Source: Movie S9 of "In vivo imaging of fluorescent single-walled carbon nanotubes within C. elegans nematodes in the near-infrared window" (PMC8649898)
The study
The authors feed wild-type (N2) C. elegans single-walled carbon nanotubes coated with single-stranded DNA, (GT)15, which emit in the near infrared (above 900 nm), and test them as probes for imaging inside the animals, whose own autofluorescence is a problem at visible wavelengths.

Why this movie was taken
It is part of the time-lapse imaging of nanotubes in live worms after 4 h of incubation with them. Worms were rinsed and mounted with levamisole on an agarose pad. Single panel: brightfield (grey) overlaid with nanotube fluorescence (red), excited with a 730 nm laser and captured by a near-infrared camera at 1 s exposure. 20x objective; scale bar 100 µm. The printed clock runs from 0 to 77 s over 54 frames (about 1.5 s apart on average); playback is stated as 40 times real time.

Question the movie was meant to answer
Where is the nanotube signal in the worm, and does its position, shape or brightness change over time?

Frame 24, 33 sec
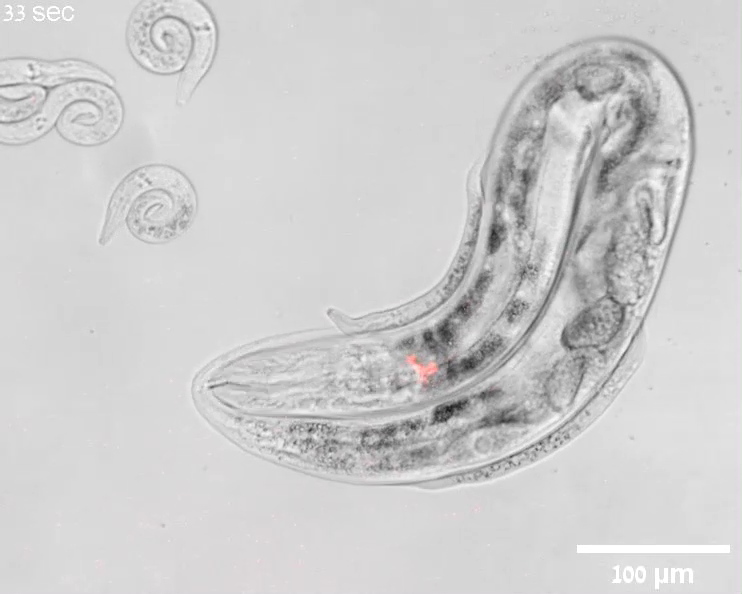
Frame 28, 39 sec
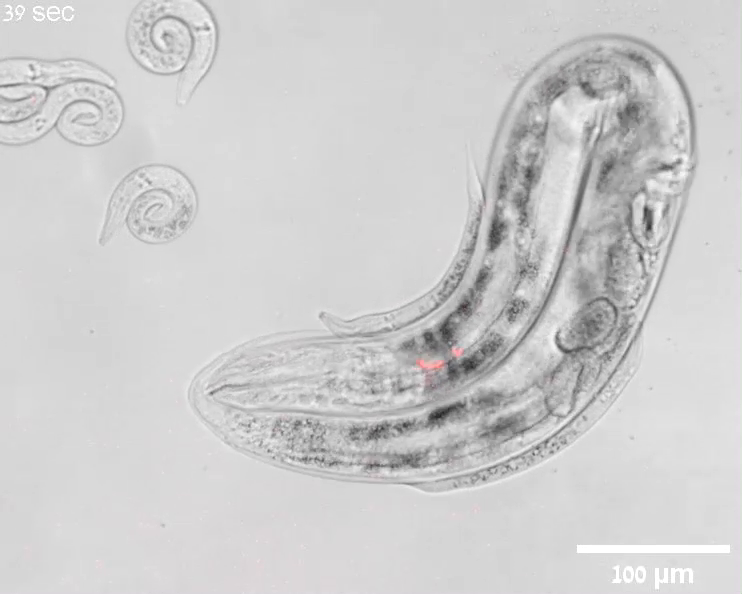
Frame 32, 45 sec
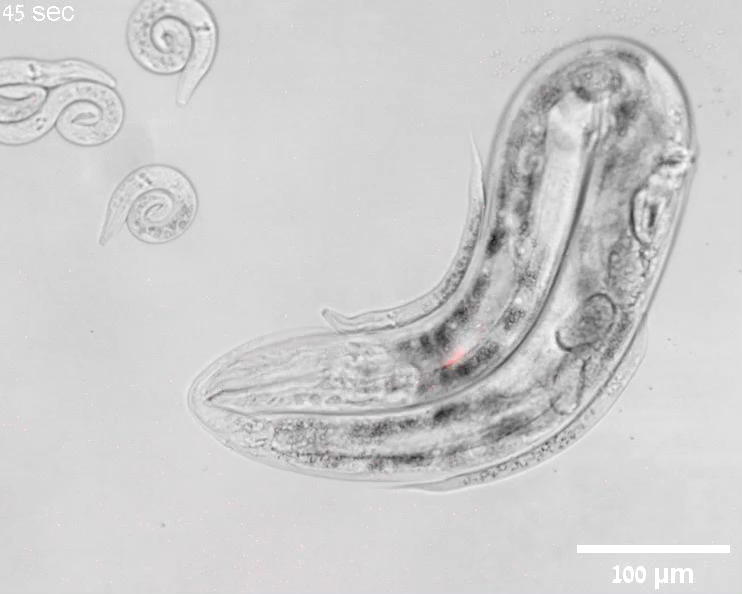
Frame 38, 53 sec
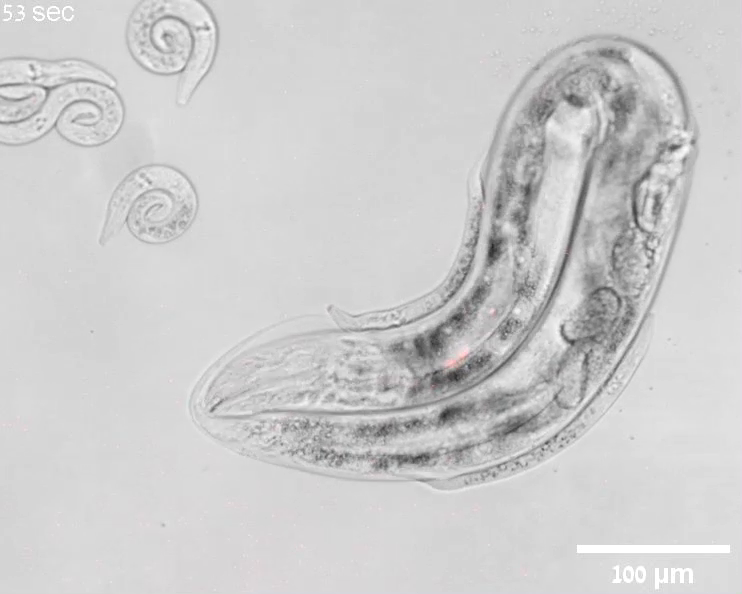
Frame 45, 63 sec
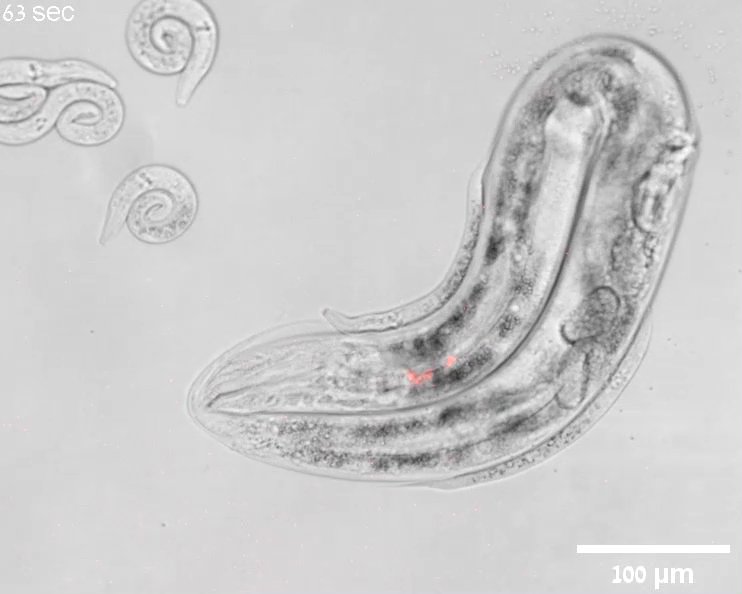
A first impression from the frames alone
Luminal flow becomes much larger just after the posterior body abruptly changes. Seen: up to about 37 s the nanotube mass moves back and forth by roughly 10 µm or less. By 39 s the posterior gut, embryos and probable vulva have changed appearance and stay changed. Over the next 7 s the mass moves back about 20 µm and then about 25 µm more, and it returns only between 57 and 62 s. Known: the worm is a pressurised tube, and the gut is squeezed mainly by muscles outside it. Inference: a posterior roll, contraction or vulval opening may have changed internal pressure or unkinked the folded gut, letting fluid move over a longer stretch. A single defecation-like contraction is another candidate. It is one coincidence in one animal, and from 62 s the excursions are small again, so the order of events does not prove a cause.

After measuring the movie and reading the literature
Gut contents surge after rear body shifts
In one drug-immobilised worm, the rear half of the body abruptly changed position and about five seconds later glowing material at the front of the gut surged roughly 50 micrometres backward and then returned, but this happened only once, so it cannot show that one caused the other.

This finding rests on one event in one worm. A causal test cannot be run on the available movies, and the indirect tests are mixed.

The gut of this folded, levamisole-treated adult holds nanotubes just behind the pharynx. For 37 s they slosh over about 16 µm, with the centroid between 14 and 30 µm from a fixed point near the bulb. Between 37 and 39 s the posterior body is rearranged in one frame. Over the vulval, embryo and lower-limb regions together, this is the largest lasting step of the movie, although the vulval region changes about as much again near frame 33. A bystander larva shows no step, so refocusing is excluded. Five of eight outline cuts are dependable and move little, which favours a roll or organ shift over a strong squeeze; the other three match poorly. The roll is therefore inferred.

The surge starts later than the first reader implied. At 39-41 s the nanotubes are still within their earlier range. They leave it at 44 s, peak at 75 µm near 49 s, swing partly back, and are home by 62 s. Most bright signal is lost meanwhile, so the far positions describe a minority of material.

In favour of a link, the movie's largest posterior step comes just before its only large surge. Against it, only one of the two leading steps before the surge was followed by one. Steps at frames 32 and 38 fall inside the surge and could be its results. Random timing would give this closeness about 9% of the time before post-hoc choice. Body change predicts red motion poorly in S9 and in S10, where three body steps brought no comparable excursion. S10 does not show the vulva, so it cannot settle the matter. The surge ends while the posterior change persists.

A defecation cycle normally lasts about 5 s and begins with flow toward the pharynx, unlike this. Missing expulsion does not exclude it, because backward flow does not depend on expulsion, and levamisole could distort it. Levamisole or coverslip pressure could also provoke a vulval response, though no egg emerges.

The paper shows the surge in Fig. 4A and plots it in Fig. S5D, attributing motion to pharyngeal pumping. The nearest known result, PMC9492717, already shows muscle-driven reciprocating gut flow. What is left is an unreported coincidence, counted once.

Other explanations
1. Mechanical pressure or unkinking link (30%). For: order, rank of the step, simultaneous headward creep. Against: delay of about 5 s, transient surge versus lasting change, weak correlations, one event; pressure and lumen opening were not measured.
2. Defecation motor programme (about 15%, including variants distorted by levamisole). For: published flow is back and forth and is driven by body-wall muscle. Missing expulsion is not strong evidence against it: backward flow in exp-1 mutants, which rarely expel, does not differ from wild type. Against: it normally lasts about 5 s and starts with flow toward the pharynx; here red moves backward, stays away about 18 s, and the posterior change does not relax.
3. Vulval opening or egg-laying contraction as the posterior event. For: the vulval region changes shape; levamisole stimulates egg laying and coverslip pressure can trigger it. Against: no egg emerges; a roll could expose the same structures.
4. Pharyngeal pumping alone, the authors' reading. For: baseline swings. Against: does not by itself explain the return from 75 µm. Not resolvable at 1.5 s per frame.
5. Refocus, stage or overlay fault (under 5%, as an explanation of the images rather than of the link). Against: steady bystander larva and the paper's separate NIR analysis with the same surge.

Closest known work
Nearest: PMC9492717 (opened): body-wall contractions of the defecation programme drive reciprocating gut flow. Same: luminal flow driven from outside the gut, backward and forward. Differs: tailward contraction first pushes contents toward the pharynx, about 5 s in all, no levamisole mentioned in the passages read, no roll.
PMC8649898 (source, opened): same movie and surge; attributes motion to pumping; does not mention the posterior event.
PMC7252377 (opened): hypothesis that egg laying and defecation share internal hydrostatic pressure; shows no anterior gut flow after a roll or vulval change.
PMC12714348 (opened): levamisole-immobilised worms lay eggs, coverslip pressure triggers it; no gut flow passage found.
PMC4657007 (abstract only): defecation coupled to locomotion.
Left as new: only the unreported timing of one posterior change and one surge in one worm.

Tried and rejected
Refocus or stage jump at frame 28: rejected by the bystander larva. Bulk tissue motion as the surge: rejected, since gut tissue creeps headward only 10-15 µm. Threshold artefact: rejected. Cross-correlation in S9 and S10: no strong relation, a weak negative for a single rare event. My earlier statement that jumps at frames 13 and 24 were followed by nothing is narrowed: after 13 the centroid reached 30.0, the top of baseline, and the five-frame window after 24 reached 29.1 because it includes frame 28. Edge reading in a check was unreliable on the lower limb and was replaced by profile registration with a planted 5 px control. Terminal-bulb template tracking was unstable and is not used.

